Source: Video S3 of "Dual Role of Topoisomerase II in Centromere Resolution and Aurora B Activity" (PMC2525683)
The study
The authors deplete topoisomerase II (TOPO II), an enzyme that removes interlinks from DNA, from cultured Drosophila S2 cells by RNA interference, or block it with drugs, and follow chromosomes and centromeres through mitosis.

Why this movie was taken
It is one of several live recordings of TOPO II-depleted cells, to compare with an untreated control. The cell was filmed 72 h after adding double-stranded RNA against TOPO II. It stably expresses RFP-H2B (histone, marks chromatin, red) and CID-GFP (centromere marker, green). Left: colour merge. Right: a grey channel that appears to be CID-GFP alone; the caption mentions only the merge. Confocal z-stacks of ten optical sections covering 10 µm were taken every 15 s. The caption sets anaphase onset as time 0, but no clock or scale bar is visible in the two frames checked. Unsure: whether each of the 100 frames is a separate time point or whether the movie also steps through optical sections, so 15 s per frame should not be assumed.

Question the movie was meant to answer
How do the chromatin and the centromeres behave during mitosis in a cell depleted of TOPO II?

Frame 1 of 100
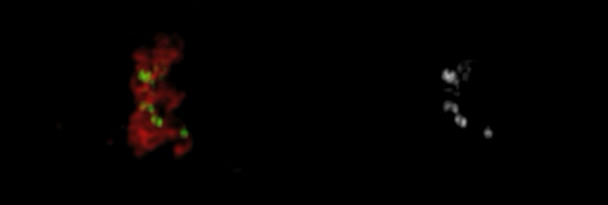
The system is a dividing Drosophila S2 cell, seen through its chromatin (RFP-H2B) and its centromeres (CID-GFP), where CID, the fly CENP-A, marks the chromatin on which kinetochores assemble. Normally, the sister kinetochores of each chromosome attach to microtubules from opposite poles, while cohesin and leftover DNA interlinks hold the sisters together. Once cohesin is cut at anaphase, the sisters can part only if TOPO II, which passes one duplex through another, has removed those interlinks. TOPO II also helps shape mitotic chromosomes, and it is abundant at centromeres in many cells. After 72 h of RNAi, the cell should have little of it, so the movie tests whether centromeres can still align, come under tension and separate, and whether the arms follow.

The cell is already in mitosis and looks to be before anaphase: its chromatin forms one elongated, ragged mass, with no two sets moving apart. At least two pairs of CID spots lie close together within it, as expected of unseparated sisters, probably pulled toward opposite poles across the mass. A larger CID cluster probably combines several centromeres. One spot sits apart at the edge beside protruding chromatin, suggesting incomplete alignment or a poorly oriented chromosome. The spindle is unlabelled, so attachment is inferred.

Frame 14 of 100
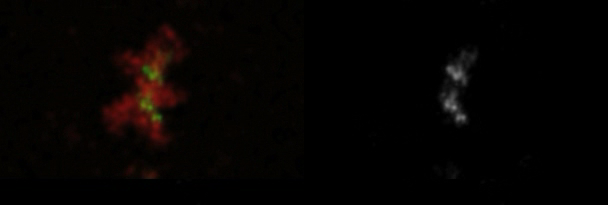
The cell is completing alignment, and the stray chromosome has reached the plate. Its CID spot, which I earlier called single, resolves into two neighbouring spots, probably sister centromeres. The pair moves inward, mostly in the first half of the interval, slows at the end of the row of centromeres, and in the last frames edges closer to its neighbours. The two spots stay close together and lie across the row, which would fit sisters facing opposite poles. Such close spacing shows no clear tension, though, and in companion recordings of depleted cells marked CID pairs can travel whole to one pole. So whatever TOPO II remains after RNAi, these centromeres can still congress, but whether they bi-orient is open.

The arms do not line up as neatly. Chromatin that was a broad mass now extends as limbs to both sides of the narrow centromere row, the longest near the newly aligned pair. Chromokinesins and growing microtubules, which push arms away from poles in other cells, may be shaping them, perhaps along with poor arm compaction or tangled arms after TOPO II loss. No sister sets have separated, so anaphase has not begun.

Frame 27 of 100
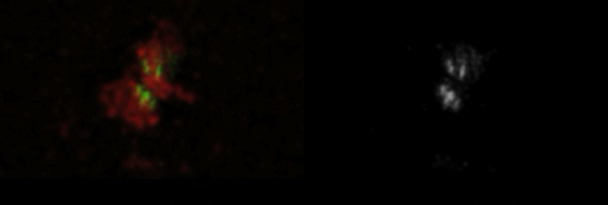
The cell is still held in metaphase, with its centromeres probably under tension from opposite spindle poles. At one end of the row, CID resolves into two parallel marks facing each other across the plate. Their gap opens early, holds, then widens slightly, by a third to a half over most of the interval, without the sustained parting of anaphase. This fits kinetochores stretching the chromatin between sisters that are still joined, though a change of focus or small rotation could add to the gap. Each mark is elongated and at times looks double, so it may hold more than one centromere; which spots are sisters cannot be read from this movie.

At the other end, the pair that arrived late moves in against its neighbour, and two distinct pairs become one tight cluster. Spindle forces are therefore still adjusting centromere positions.

The arms change shape but stay splayed on both sides: one limb thins while chromatin opposite broadens. Centromere order thus continues to exceed arm order; whether the arms are entangled cannot be judged until the sisters try to part.

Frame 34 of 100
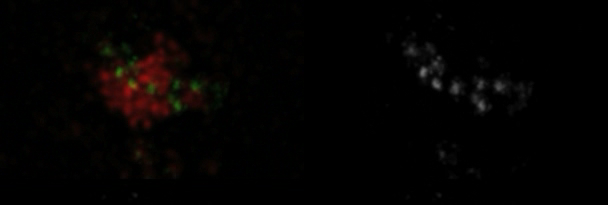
The cell enters anaphase: centromeres part, but most of the chromatin does not follow. After holding their metaphase arrangement for two or three frames, the two facing CID marks move apart abruptly from about frame 29 or 30, more than tripling their gap within three or four frames, while the bulk of H2B stays between them. This sustained separation probably reflects separase cutting cohesin, letting kinetochore microtubules pull centromeres poleward. So the depleted cell can still trigger anaphase and move many centromeres to opposite sides.

The arms are now being tested. The leading centromeres lie at or beyond the edge of the main mass, with only thin or patchy chromatin near them, as expected if DNA interlinks hold sister arms together. Ordinary early-anaphase trailing or poor arm compaction could contribute.

Separation is also uneven. The tight cluster breaks into at least four CID signals: two go toward one side and one toward the other, while one barely moves and remains between the groups. Two neighbours leaving together could be sisters drawn to the same pole, but they were too crowded to identify. The lagging centromere may be restrained by tangled DNA, or wrongly attached to both poles.

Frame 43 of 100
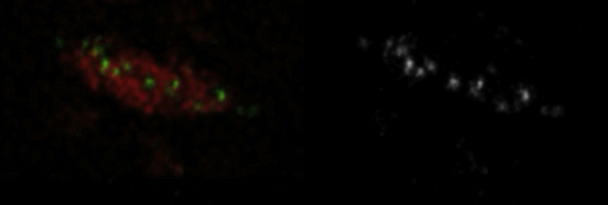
The kinetochores keep pulling the centromeres poleward, and the chromatin stretches behind them without splitting. The outermost CID signals on the two sides move apart steadily, extending the span of centromeres by roughly half. H2B, broad with limbs projecting sideways at the start, narrows into a continuous spindle-shaped mass along the direction of pull. The arms are therefore being drawn in, so the bulk of the chromatin no longer simply stays behind, as my last note suggested. Arms that were merely slow should begin to resolve into two sets; in the untreated companion recording a clear gap opens within two minutes of anaphase onset. Here they bridge the whole gap, which fits sisters still tied by DNA links that the scarce TOPO II cannot remove. Poor compaction could add to it.

Several CID signals stay near the middle while the others advance: the central one, a bright and a fainter one on one side of it, and a third, very faint one at the chromatin edge. The bright and fainter signals start clearly apart, and the fainter one then slides back toward the centre, so by the end they overlap and look like one patchy signal. Opposing attachments or tethered arms could hold these centromeres back.

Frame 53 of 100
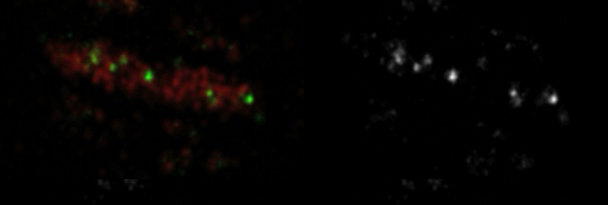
One of the lagging centromere signals breaks free, while the arms remain joined. The two CID signals that overlapped beside the central one now move apart: the brighter one travels poleward and catches up with its neighbour, while the fainter one continues its drift back to the central spot and appears to merge with it. Because they were separate before they overlapped, this is two centromeres passing each other rather than one signal visibly dividing; whether they are sisters is unknown. A wide gap in CID now opens between the two groups, except for one faint signal that stays at the edge of the chromatin.

H2B still fills that gap. The chromatin lengthens by about a quarter and thins, but remains one continuous rod. The sister arms are therefore drawn out rather than resolved, consistent with persistent DNA interlinks. Probably kinetochore pulling continues, perhaps with spindle elongation.

The central centromere hardly moves, so it may still be tethered or pulled both ways. Its brightening is uncertain evidence of merging, because background noise rises too.

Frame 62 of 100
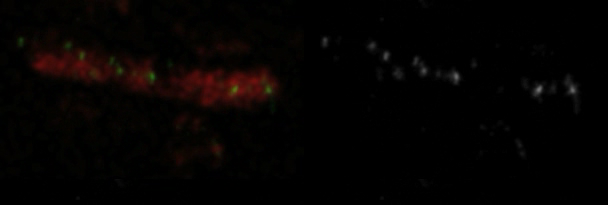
The cell keeps elongating its chromatin, but strain now appears uneven along the bridge. The H2B rod lengthens by almost a fifth and becomes thinner and dimmer at a waist beside the lagging central centromere. Chromatin still crosses that waist, so the sisters have not separated. It may be where the remaining linked arms are stretched most, although early furrow constriction, unlabelled here, could also squeeze it.

The two centromere groups behave differently. On one side, two CID signals advance almost together, widening their gap from the central centromere. On the other, the cluster strings out into a chain: one previously faint signal travels beyond the chromatin tip, others follow, and an inner pair hardly advances. Kinetochore fibres or spindle elongation are probably still pulling, while different chromosomes meet different resistance from linked arms.

The central centromere remains almost stationary, supporting a persistent tether or opposing attachments, which this movie cannot distinguish.

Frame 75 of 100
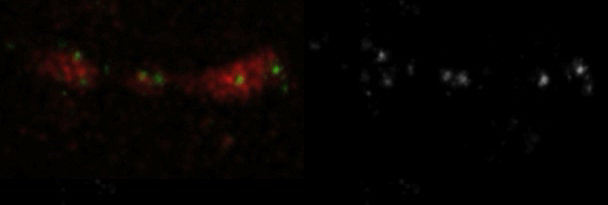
The stretched bridge thins to the limit of detection: its single chromatin rod becomes two polar masses with a small island between them. From about a third of the way through, H2B fades on one side of the island until it cannot be told from background, and the chromatin on either side rounds up while the total span hardly grows. This looks like recoil as tension drops, though late-mitotic compaction could contribute. I expected failure at the waist beside the central centromere, but the gap opens on its other side, and dim chromatin still crosses the waist.

The inner CID pair that had barely advanced comes apart at this gap. Its brighter signal moves back to the central centromere, roughly halving the distance, and ends in the island; its fainter partner moves the other way and stops in the gap, near the edge of the polar mass. Movement away from the gap on both sides is what released tension would produce, although opposite poleward pulls on the two could do the same. The brighter signal and the central centromere now belong clearly to neither daughter set.

The gap could reflect DNA breakage, late unlinking by residual TOPO II, or a thread too thin for H2B to reveal. In fly brains with partial TOPO II loss, anaphase bridges do rupture (PMC4207652). A closing furrow, unlabelled here, might also squeeze the bridge.

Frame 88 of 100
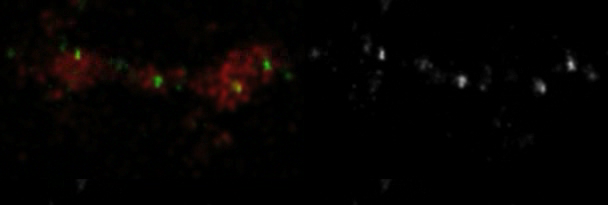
The cell has largely stopped pulling its two chromatin sets apart, and centromeres drift back between them. The main CID signals in both daughter masses hardly advance, and one outer signal even edges back, so poleward force has probably faded as the cell approaches mitotic exit.

In the central island, the inner CID signal continues its steady approach to the nearly stationary central centromere, and by about two-thirds of the way through they form one compact signal. Two fainter CID signals then cross the gap toward them: one leaves the edge of the farther daughter mass and covers most of the distance to the island, and the one that had stopped in the gap turns inward in the last few frames. Linked chromatin may be reeling them in after tension fell, though overlap in depth could look similar. On the island's other side, a faint CID signal seems to peel off the central cluster and shift slightly away, while a still fainter one that has long lagged there persists.

H2B does not show a clean final cut: dim chromatin still reaches from the island toward the nearer mass for most of the interval, becoming patchy at the end. The gap on the other side partly refills rather than widening, favouring a thin surviving thread there over complete breakage. The nearer mass broadens and looks mottled, perhaps from early decondensation, but the fading, noisy signal makes this uncertain.

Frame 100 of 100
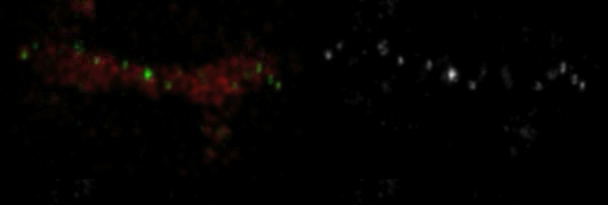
The daughter chromatin sets draw partly back together instead of completing separation. The farther mass shifts toward the island, and in the last four frames H2B fills the gap between them, while dim chromatin continues to join the island to the nearer mass. A continuous bar again runs between the two sets through the former island. The total CID span shortens by nearly a tenth. One inner centromere of the farther set moves back, cutting its distance to the central centromere by about a third, mostly in the first half of the interval. Fainter CID signals from the gap reach the flank of the central one and stop there. Centromeres of the other set move in only slightly. Poleward force has probably faded, letting linked arms recoil. Decondensing chromatin or a focus change could also fill the gap, and a tilt of the cell would shorten the span, but a tilt should shorten both sides and only one side contracts toward the centre.

The refilling suggests that the bridge had thinned below detection rather than broken, although chromatin from severed ends could also have come together.

The bright central CID signal still belongs to neither set. Most CID signals went to one side or the other after TOPO II depletion, but the arms apparently never resolved, as persistent DNA interlinks predict. The final outcome, including cytokinesis, is not shown.

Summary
In mitosis, kinetochores built on CID chromatin pull sister centromeres poleward. The arms can follow only once cohesin is cut and TOPO II has removed the DNA interlinks between sisters. In this TOPO II-depleted S2 cell, a late chromosome joined the plate by frame 14, and centromeres stayed aligned, with two marks facing each other across the plate, through frame 27, while the arms splayed to both sides. From about frame 30 the centromeres parted abruptly, so anaphase began. Chromatin was then drawn into one continuous rod (frames 43–62), with one CID signal nearly stationary in the middle and fainter ones lagging beside it. By frame 75 the rod looked like two masses with an island between them, and from about frame 69 inner centromeres moved back toward the centre. By frame 100 chromatin again filled the gap and the CID span had shortened slightly, probably because poleward force had faded and linked arms recoiled. The companion recordings' clocks advance by their stated stack interval at each frame, so each frame here is very probably one 15 s time point, and anaphase was followed for about 17 minutes.

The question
In this cell, centromeres align and most move to one side or the other at anaphase, but the chromatin arms never resolve into two clean sets. Frames 14–27 show alignment, 30–43 centromere separation, 53–62 the unbroken bridge, and 75–100 an apparent gap that refills. One or more centromeres remain trapped centrally. In the untreated companion recording a clear gap splits the chromatin within two minutes of anaphase onset; here it is still bridged after eight. The movie answers clearly how the chromatin and centromeres moved, but only partly why. Persistent interlinks fit best, yet poor compaction, wrong attachments and incomplete depletion are not excluded. Whether sisters went to opposite poles is not shown: CID pairs are unmarked here, and in companion depleted recordings many marked pairs travel whole to one pole, unlike the control. Other work reports that TOPO II in S2 cells is needed for centromere resolution and to prevent incorrect attachment (PMC4207652). The outcome also varies: another depleted cell, filmed at 96 h, did separate its chromatin within about four minutes. Only one cell is shown, spindle and furrow are unlabelled, and late frames are noisy.

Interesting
1. One centromere stays central from anaphase to the end. It may be merotelic (attached to both poles), or unseparated sisters. I am confident that it lags, but not why. Labelling tubulin and an outer kinetochore protein, then cutting microtubules on one side by laser, would distinguish opposing pulls from a DNA tether.

2. Inner centromeres move back toward the centre late (frames 69–84, then others from about 76 to 95). As the gap opens, one inner pair separates in opposite directions. The stretched chromatin may store elastic tension that wins once poleward force fades. I am moderately sure, since focus changes could mimic part of it. Severing the bridge by laser should abolish the return, whereas depolymerising microtubules in mid-anaphase should trigger it early.

3. Chromatin thins below detection and then refills (frames 75–100), suggesting a surviving thread rather than breakage. My confidence is low, because decondensation or noise could look the same, and bridges do rupture in fly brains with partial TOPO II loss (PMC4207652). Staining fixed cells for PICH-like bridge proteins, if flies have a counterpart, or for γH2Av, a DNA-damage mark, would test thread against break.

